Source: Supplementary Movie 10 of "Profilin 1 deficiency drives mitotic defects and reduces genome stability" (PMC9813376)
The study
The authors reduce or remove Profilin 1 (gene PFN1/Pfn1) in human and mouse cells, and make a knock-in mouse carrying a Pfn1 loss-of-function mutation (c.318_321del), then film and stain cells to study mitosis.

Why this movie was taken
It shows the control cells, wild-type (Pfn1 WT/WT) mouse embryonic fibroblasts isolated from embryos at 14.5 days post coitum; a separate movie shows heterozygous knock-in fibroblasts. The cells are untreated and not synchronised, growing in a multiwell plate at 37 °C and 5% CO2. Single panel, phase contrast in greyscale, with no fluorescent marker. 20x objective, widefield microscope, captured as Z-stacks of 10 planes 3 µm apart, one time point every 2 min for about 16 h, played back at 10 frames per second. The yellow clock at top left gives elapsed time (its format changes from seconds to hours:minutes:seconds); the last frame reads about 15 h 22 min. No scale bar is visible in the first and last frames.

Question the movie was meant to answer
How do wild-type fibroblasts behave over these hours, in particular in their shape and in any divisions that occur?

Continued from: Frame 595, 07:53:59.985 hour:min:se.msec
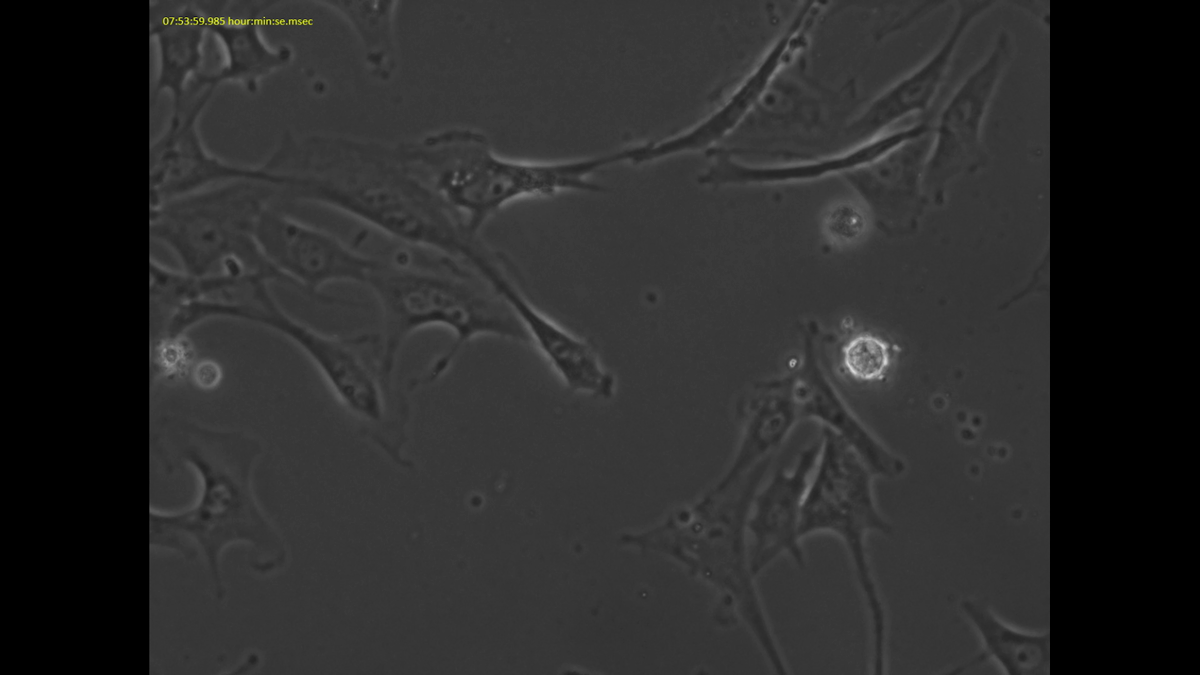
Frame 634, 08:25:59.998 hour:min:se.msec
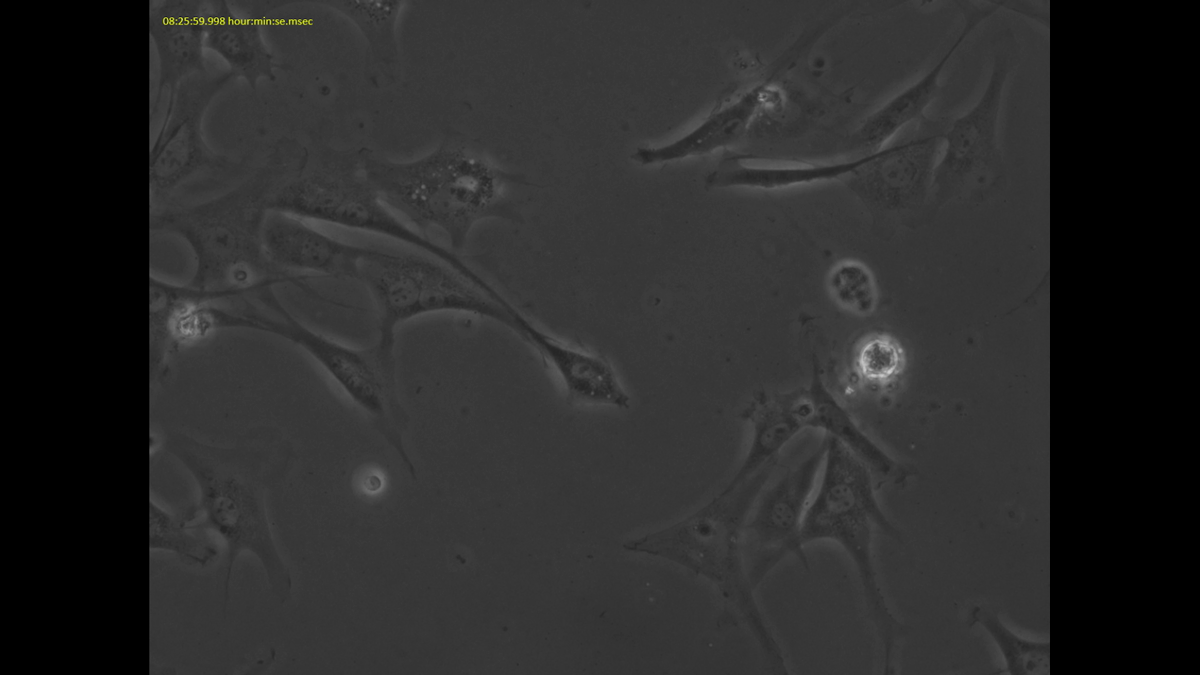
The granule-rich fibroblast breaks its last connection to the elongated neighbour, and both cells respond as though tension has been released. By 8:00 the shared strand is a hair-thin thread and the granule-rich cell has a compact, refractile rear; a last beaded trace of the thread is gone by 8:10. That cell then relaxes into a broad, flat shape around a clear nucleus. The elongated cell keeps its near tip in place while the opposite tail shortens, its bright end moving toward the cell body until 8:26. Probably, myosin II pulls in a tail whose adhesions have released, with the bright end being gathered membrane, although attached debris could look similar.

The broad cell beside the former teardrop finishes withdrawing its lower arm, leaving a smooth concave edge. No division is visible.

At the left edge, the smaller round body drifts into open space without attaching, which further favours death or detachment over division. The apoptotic cell and the floating granular cell remain unspread; the latter becomes more oval.

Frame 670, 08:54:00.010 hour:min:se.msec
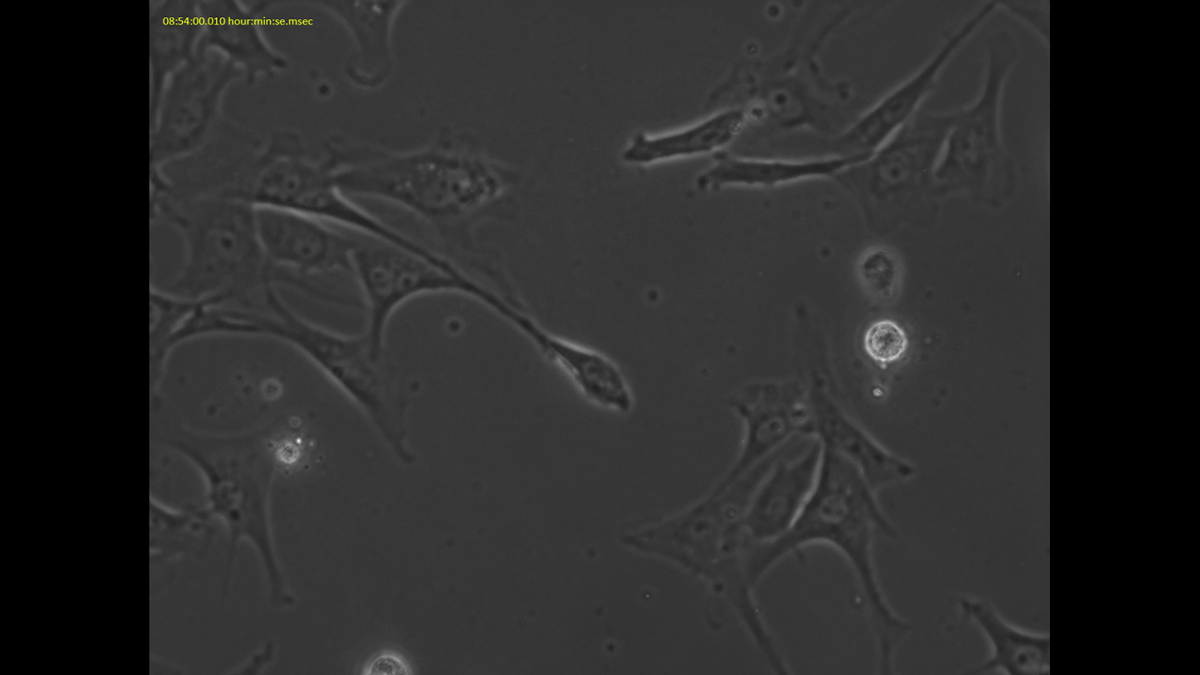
The attached fibroblasts keep crawling and reshaping in interphase without visibly dividing, while unattached cells and fragments pass among them. The ragged body at the left edge comes off the narrow cell's process by about 8:50 and drifts away with small fragments, while that process stays intact. This supports dead material resting on a living cell. A large, granular round cell appears beside it by 8:42. Probably the same cell is in open space by 8:50 and at the lower edge by 8:54, far too fast for crawling. It is floating, but could be dying or a loosely attached mitotic cell washed free.

The granule-rich cell draws in its lower margin and lengthens. The elongated cell shortens and thickens, and the bright clump at its retracted end shrinks to specks beside a neighbour's nucleus. Membrane resorption or debris loss could explain this. Its compaction probably reflects continued myosin contraction, though sharper edges across the field partly reflect a focus shift.

The apoptotic cell now has a smoother outline and few attached bodies, consistent with blebbing having ended.

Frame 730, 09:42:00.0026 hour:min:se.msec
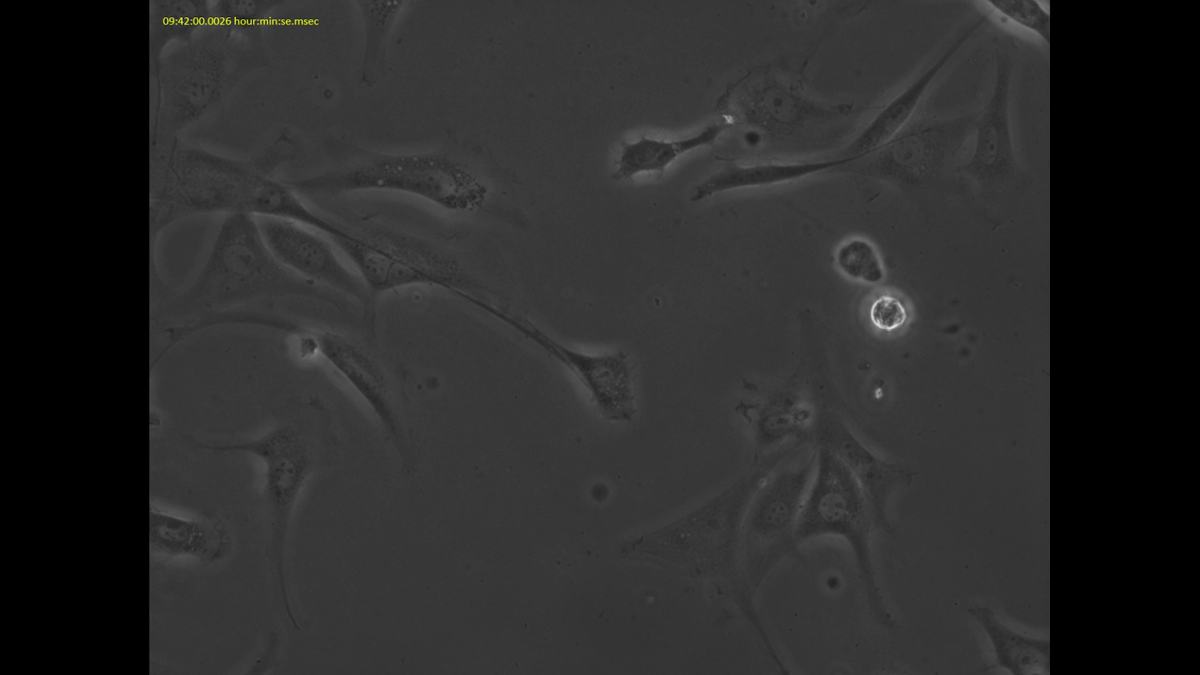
No attached fibroblast visibly divides, and several reinforce a front-rear axis as they migrate. The cell at the end of the long, shared strand widens into a fan while its stalk narrows, fitting actin-driven protrusion at the front with a rear still anchored. The elongated cell freed earlier from the granule-rich one gathers its body away from the bright clump, leaving a thin stalk there. Its opposite end sprouts short spikes, which could be filopodia or retraction fibres.

At the left, the narrow cell becomes lumpy at its junction with the arcing process from 9:04, then bears a round knob by 9:26. This is probably membrane gathered from a contracting rear, though a stuck dead fragment is possible. Below it, a cell shifts its body and draws out a long tail.

The apoptotic cell stays round and unspread. The floating granular cell becomes pear-shaped and tapers toward it, perhaps sticking to it; its crisper outline may reflect settling or the focus shift. Another granular round cell drifts through briefly around 9:26.

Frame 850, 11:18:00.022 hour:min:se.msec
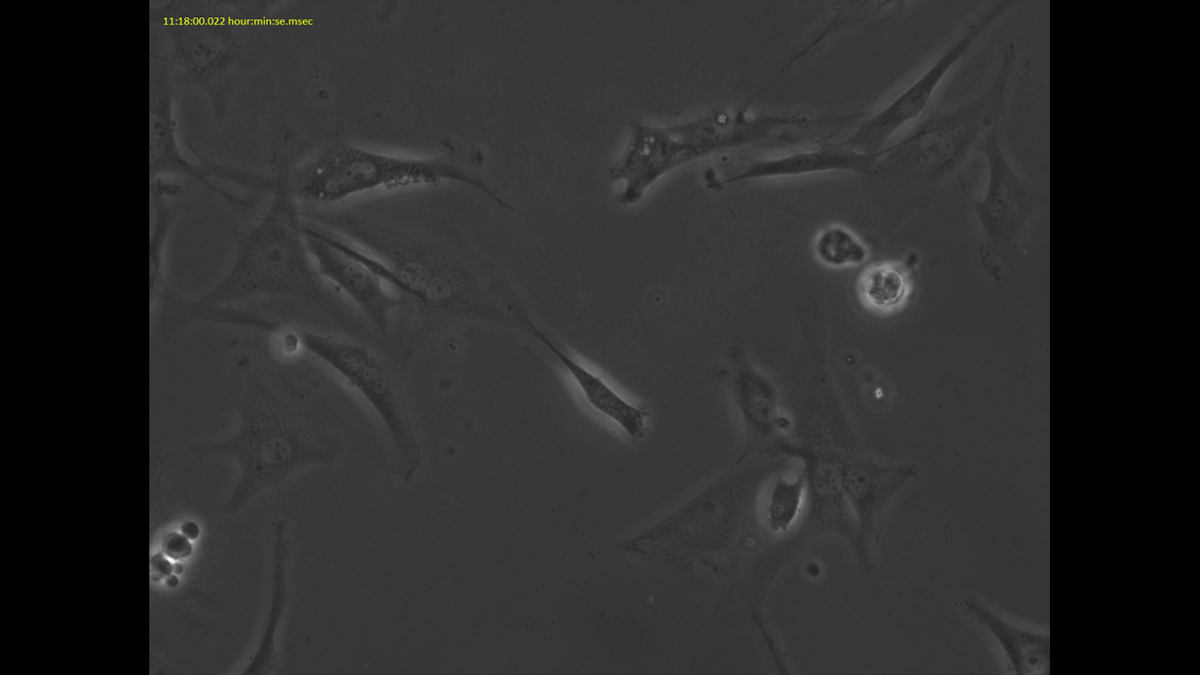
Two fibroblasts contract abruptly, and one of them shows a cleavage furrow. The cell at the lower left edge is drawn in by 11:02, a smooth sphere at 11:10, and pinched into two stacked lobes by 11:16. Unequal blebs cover both lobes by 11:18. Blebbing as cleavage begins matches the earlier divisions here, so cytokinesis partly out of view is likelier than apoptosis. In the lower cluster, a flat cell with a clear nucleus until 11:10 shrinks between about 11:14 and 11:16 into a small bright-rimmed oval while its neighbours stay spread. That could be mitotic rounding, simple retraction or the shrinkage of early apoptosis.

The fan-shaped cell pulls free of the long strand by 10:46. The strand's opposite end then draws back toward its own cell, while the freed cell narrows into a spindle. This suggests that two processes were joined or stacked there, and myosin tension reeled both in after release. The compact cell near the broad upper cell widens again, with bright vesicles that are possibly macropinosomes, and the tailed lower-left cell flattens around a clear nucleus. The earlier apoptotic cell never re-spreads.

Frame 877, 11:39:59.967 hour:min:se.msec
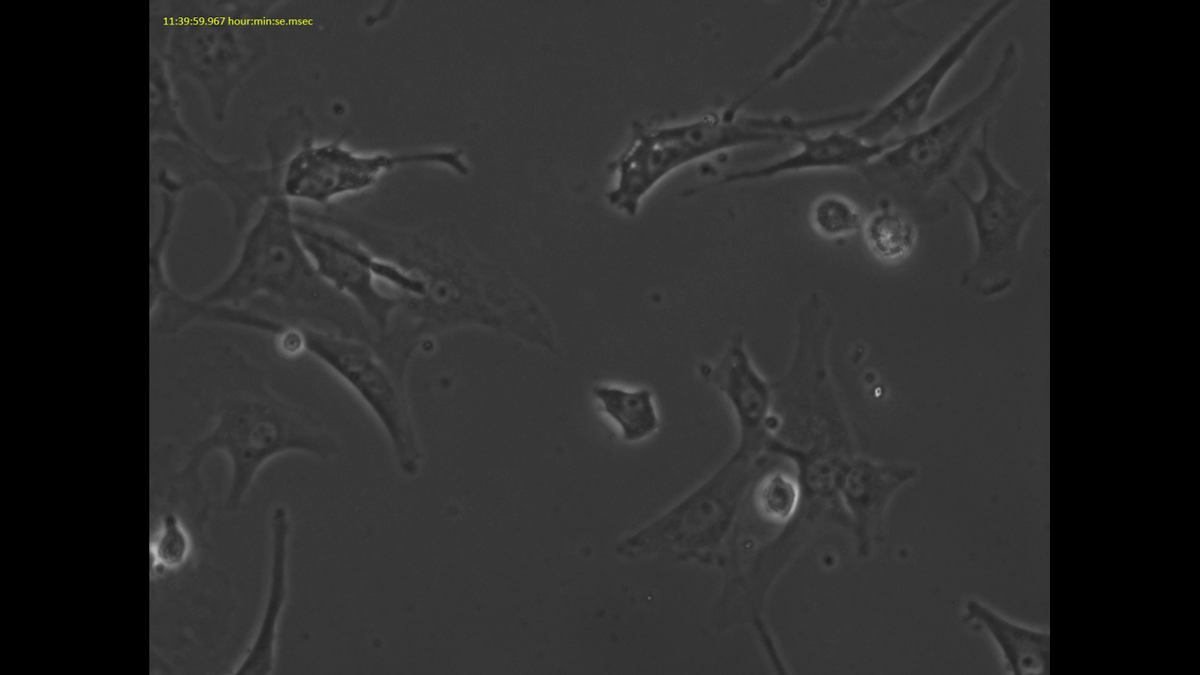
The spindle-shaped migrant finally releases its rear. Its tail still overlaps the broad, binucleate cell at 11:24, but by 11:28 the cell has snapped into a compact, angular body, leaving a thin pointed margin on that neighbour. Recoil within about 4 min after long stretching suggests stored myosin tension shed as the last rear adhesions failed. The cell stays angular and unrounded through 11:40, so this looks like motility rather than mitosis.

The small oval cell in the lower cluster rounds progressively, from angular at 11:20 to nearly spherical and bright-rimmed by 11:34 to 11:40, without blebbing or cleavage. It covers only about 60% of the area of this movie's rounded mitotic cells. Such a small, dark-cored body could be an unusually small mitotic cell, but fits cell shrinkage in early apoptosis as well or better.

At the left edge, the blebs subside by about 11:38. One smooth body remains in view, with a bright boundary on its outer side, as expected if its sister lies beyond the field. The granule-rich upper cell shortens its tail and bunches up late, either retracting or beginning to round. The earlier apoptotic cell turns duller and granular, perhaps from membrane failure or defocus.

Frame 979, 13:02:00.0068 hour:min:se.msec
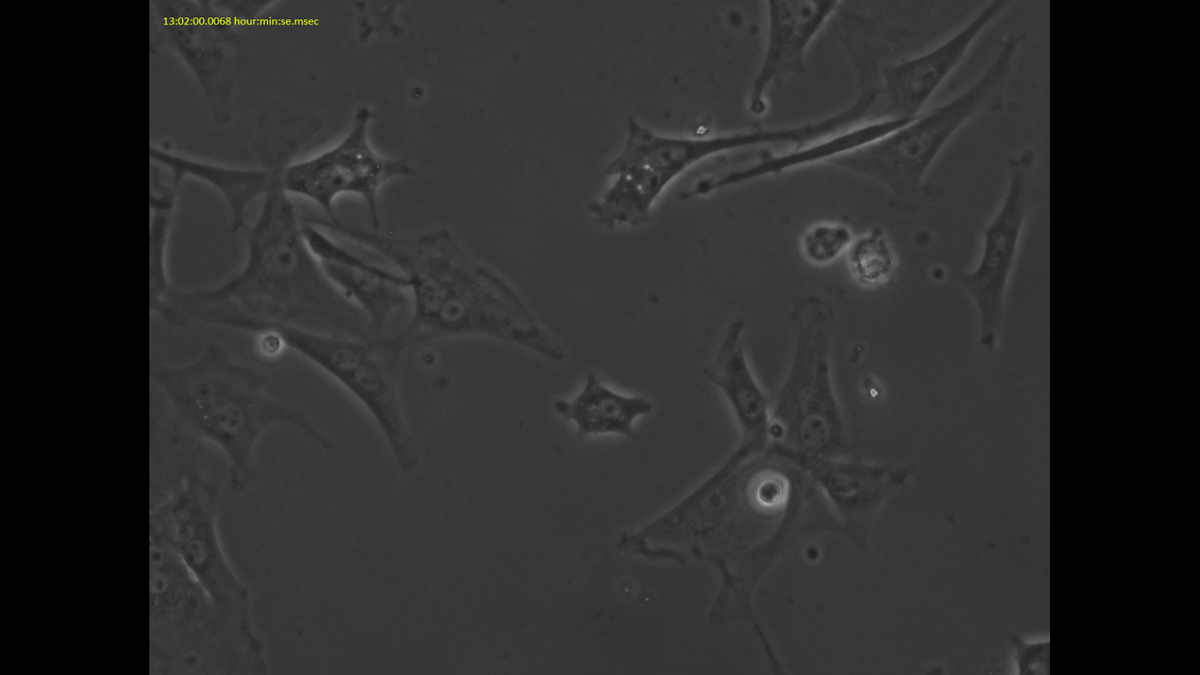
One late mitosis ends well, another cell probably dies, and an earlier failed division becomes visible. At the left edge, the body beside the field boundary dulls by 11:54 and flattens by 12:08. By 13:02 spread cytoplasm there holds at least two nuclei with a bright boundary between them, supporting completed cytokinesis, although a neighbour could have crawled in.

The former teardrop cell, now a long arc carrying a round knob, shows two nuclei pressed together without a cell boundary between them, clearest from 12:24. It rounded and furrowed hours earlier without producing a separate sister, so its cytokinesis probably failed and left it binucleate. In other wild-type mouse embryonic fibroblast cultures, binucleate cells also arise spontaneously, mostly by cytokinesis failure (PMC13147676).

The lower-cluster cell blebs from 11:44 until about 11:58, then becomes a smooth, bright-rimmed sphere with a dark core. It shows neither cleavage nor re-spreading by 13:02, whereas earlier mitotic cells cleaved soon after rounding. Apoptosis fits best, though mitotic arrest is possible.

The granule-rich cell withdraws its tail by 12:22 and extends several short arms, so it was retracting rather than rounding for mitosis. The central migrant also sprouts corner protrusions around a visible nucleus. The rightmost cell narrows from triangular to spindle-shaped.

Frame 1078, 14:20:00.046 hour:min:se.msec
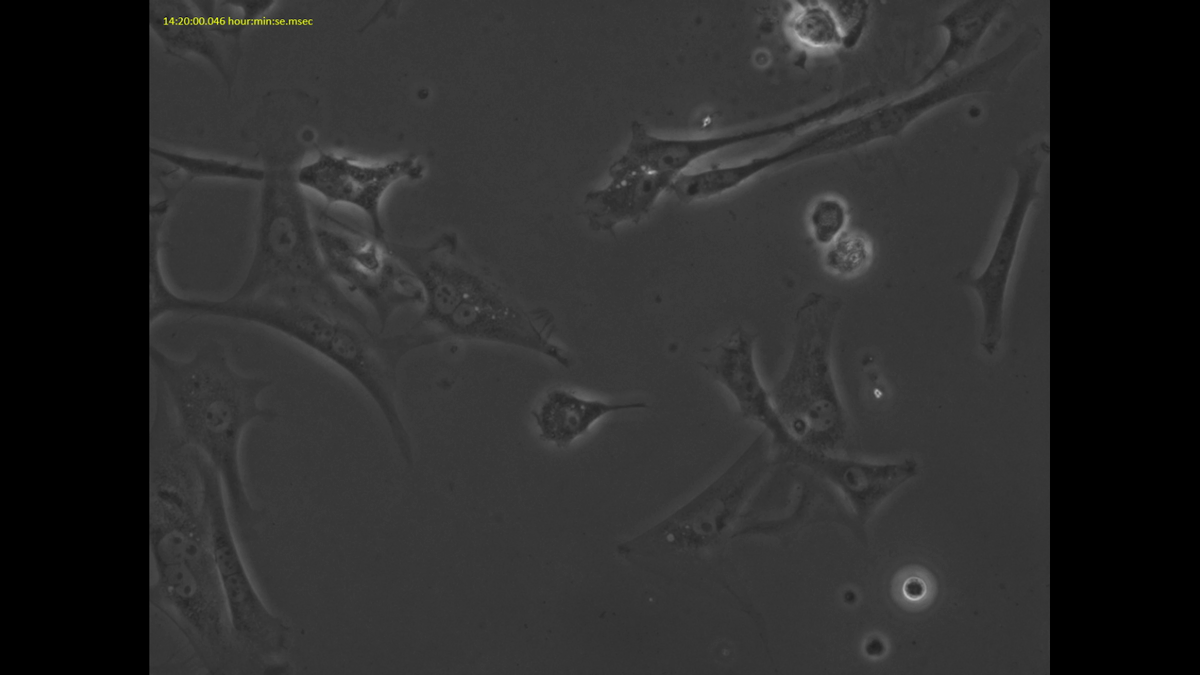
The central migrant chooses a front. It keeps several competing arms until about 13:54, narrows to a wedge by 14:08, and by 14:20 has a thick body with spiky margins opposite one thin tail. Its visible nucleus argues against mitosis. Probably Rac-driven actin assembly won at one side while RhoA and myosin II drew in the others.

At the top edge, a spread cell shortens by 13:54 and becomes a bright, rounded mass by 14:08. A darker body lies beside it at 14:20. This could be mitotic rounding with cleavage, but the body is granular and cut off, so death remains possible.

The bright-rimmed sphere leaves the lower cluster after 14:08, and probably the same one lies in open space at 14:20, undivided. Losing its hold favours death over mitotic arrest. The broad cell below it had already withdrawn its lower arm by 13:54.

The granule-rich cell compacts, re-extends and finally spreads away from its neighbour, again cycling through contraction and protrusion without dividing.

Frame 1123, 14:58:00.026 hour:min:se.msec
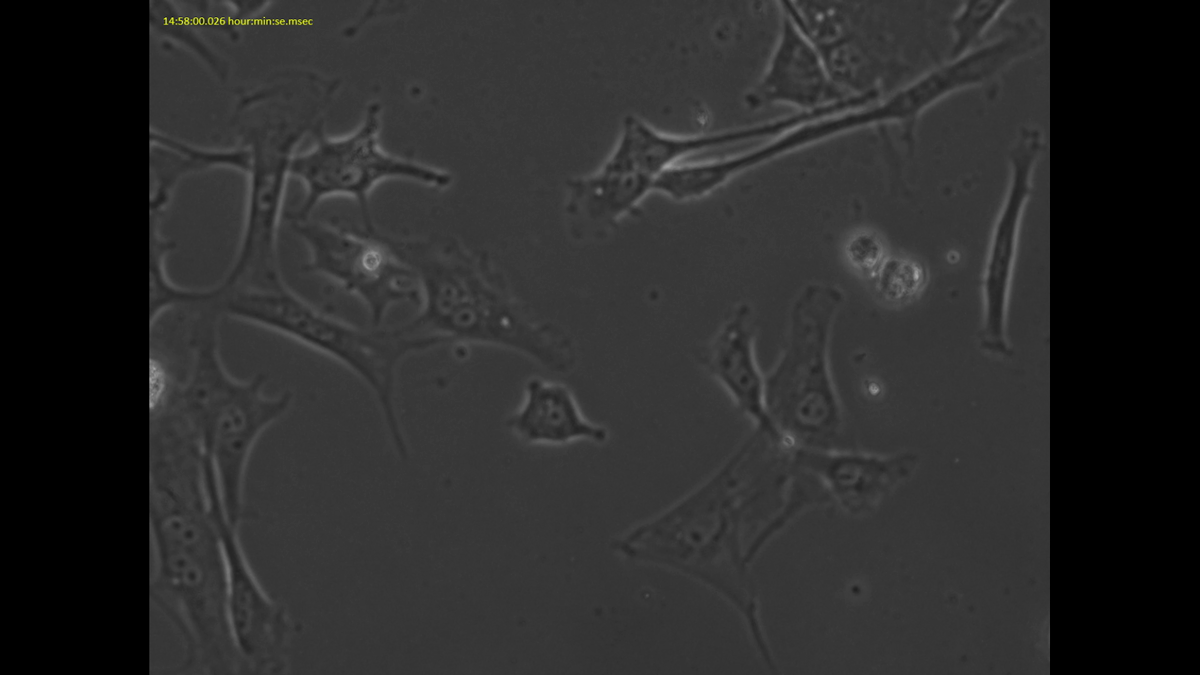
The cell at the top edge most likely completes a division. Its bright, rounded mass becomes angular by 14:34, as if gripping the substrate again, then flattens between 14:40 and 14:50. By 14:58 two spread cells lie there, separated by a bright boundary, with nucleoli clear in at least one. Re-spreading makes death unlikely, though cleavage was out of view and a neighbour could have crawled in. Presumably, falling Cdk1 activity lets adhesions and Rac-driven actin assembly re-form.

The central migrant's polarity proves short-lived, so saying it had chosen a front was premature. It reels in its tail by 14:26, stays compact and many-cornered, then extends a new point on the old tail side from about 14:46. Its nucleus stays visible.

The rightmost cell withdraws its side arm by 14:46 and becomes a straight spindle, probably through local myosin contraction. The bright-rimmed sphere drifts out of view, confirming detachment and favouring death. The apoptotic cell and its companion remain unspread.

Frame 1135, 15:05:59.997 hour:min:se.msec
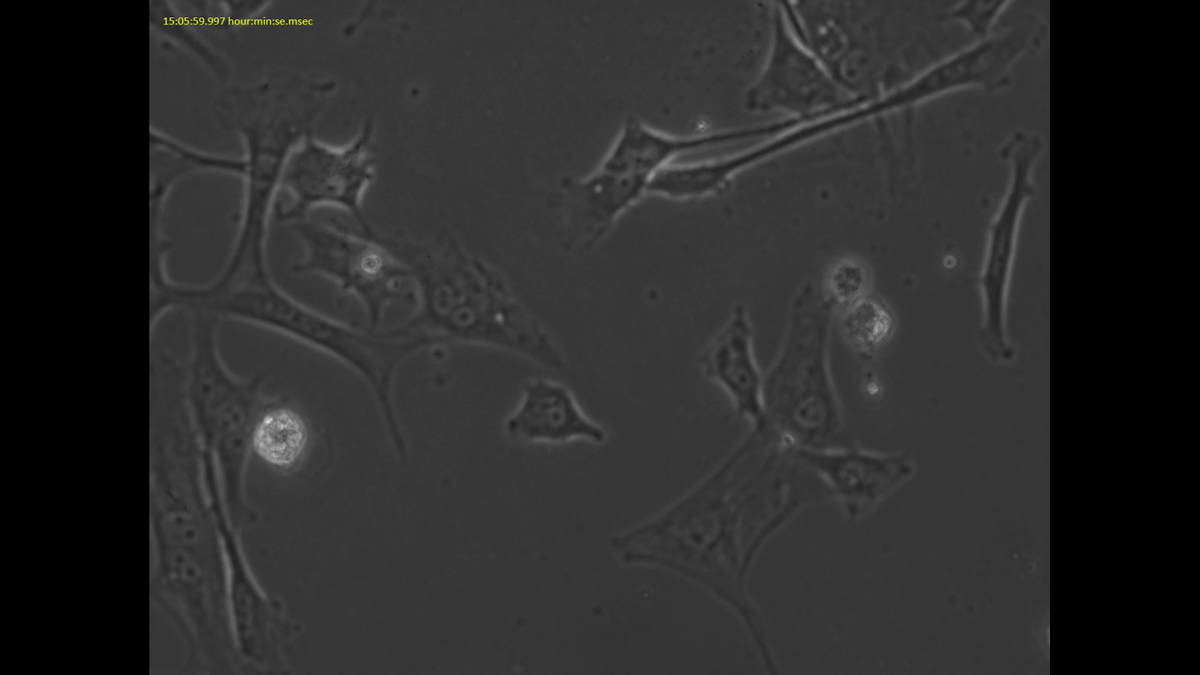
The many-armed fibroblast beside the narrow upper-left cell abruptly releases its longest arm. Its upper margin thickens and ruffles by 15:02 while the arm stays extended through 15:04, then by 15:06 the arm has recoiled into a compact body with a knobbly edge. Collapse within about 2 min suggests that myosin II tension built up against a holding tip until its adhesions failed. The knobs could be gathered membrane or small blebs. Its other contacts persist, so retraction is likelier than mitotic rounding, though its nucleus is now hard to see.

A bright, granular round cell enters from the left edge by 15:00 and passes over spread neighbours, too fast for crawling. It is floating and probably dying. The apoptotic cell and its companion also shift and swivel together between 15:04 and 15:06, which supports their sticking to each other while barely gripping the substrate.

The central migrant stays compact with a visible nucleus, and no attached cell visibly divides.

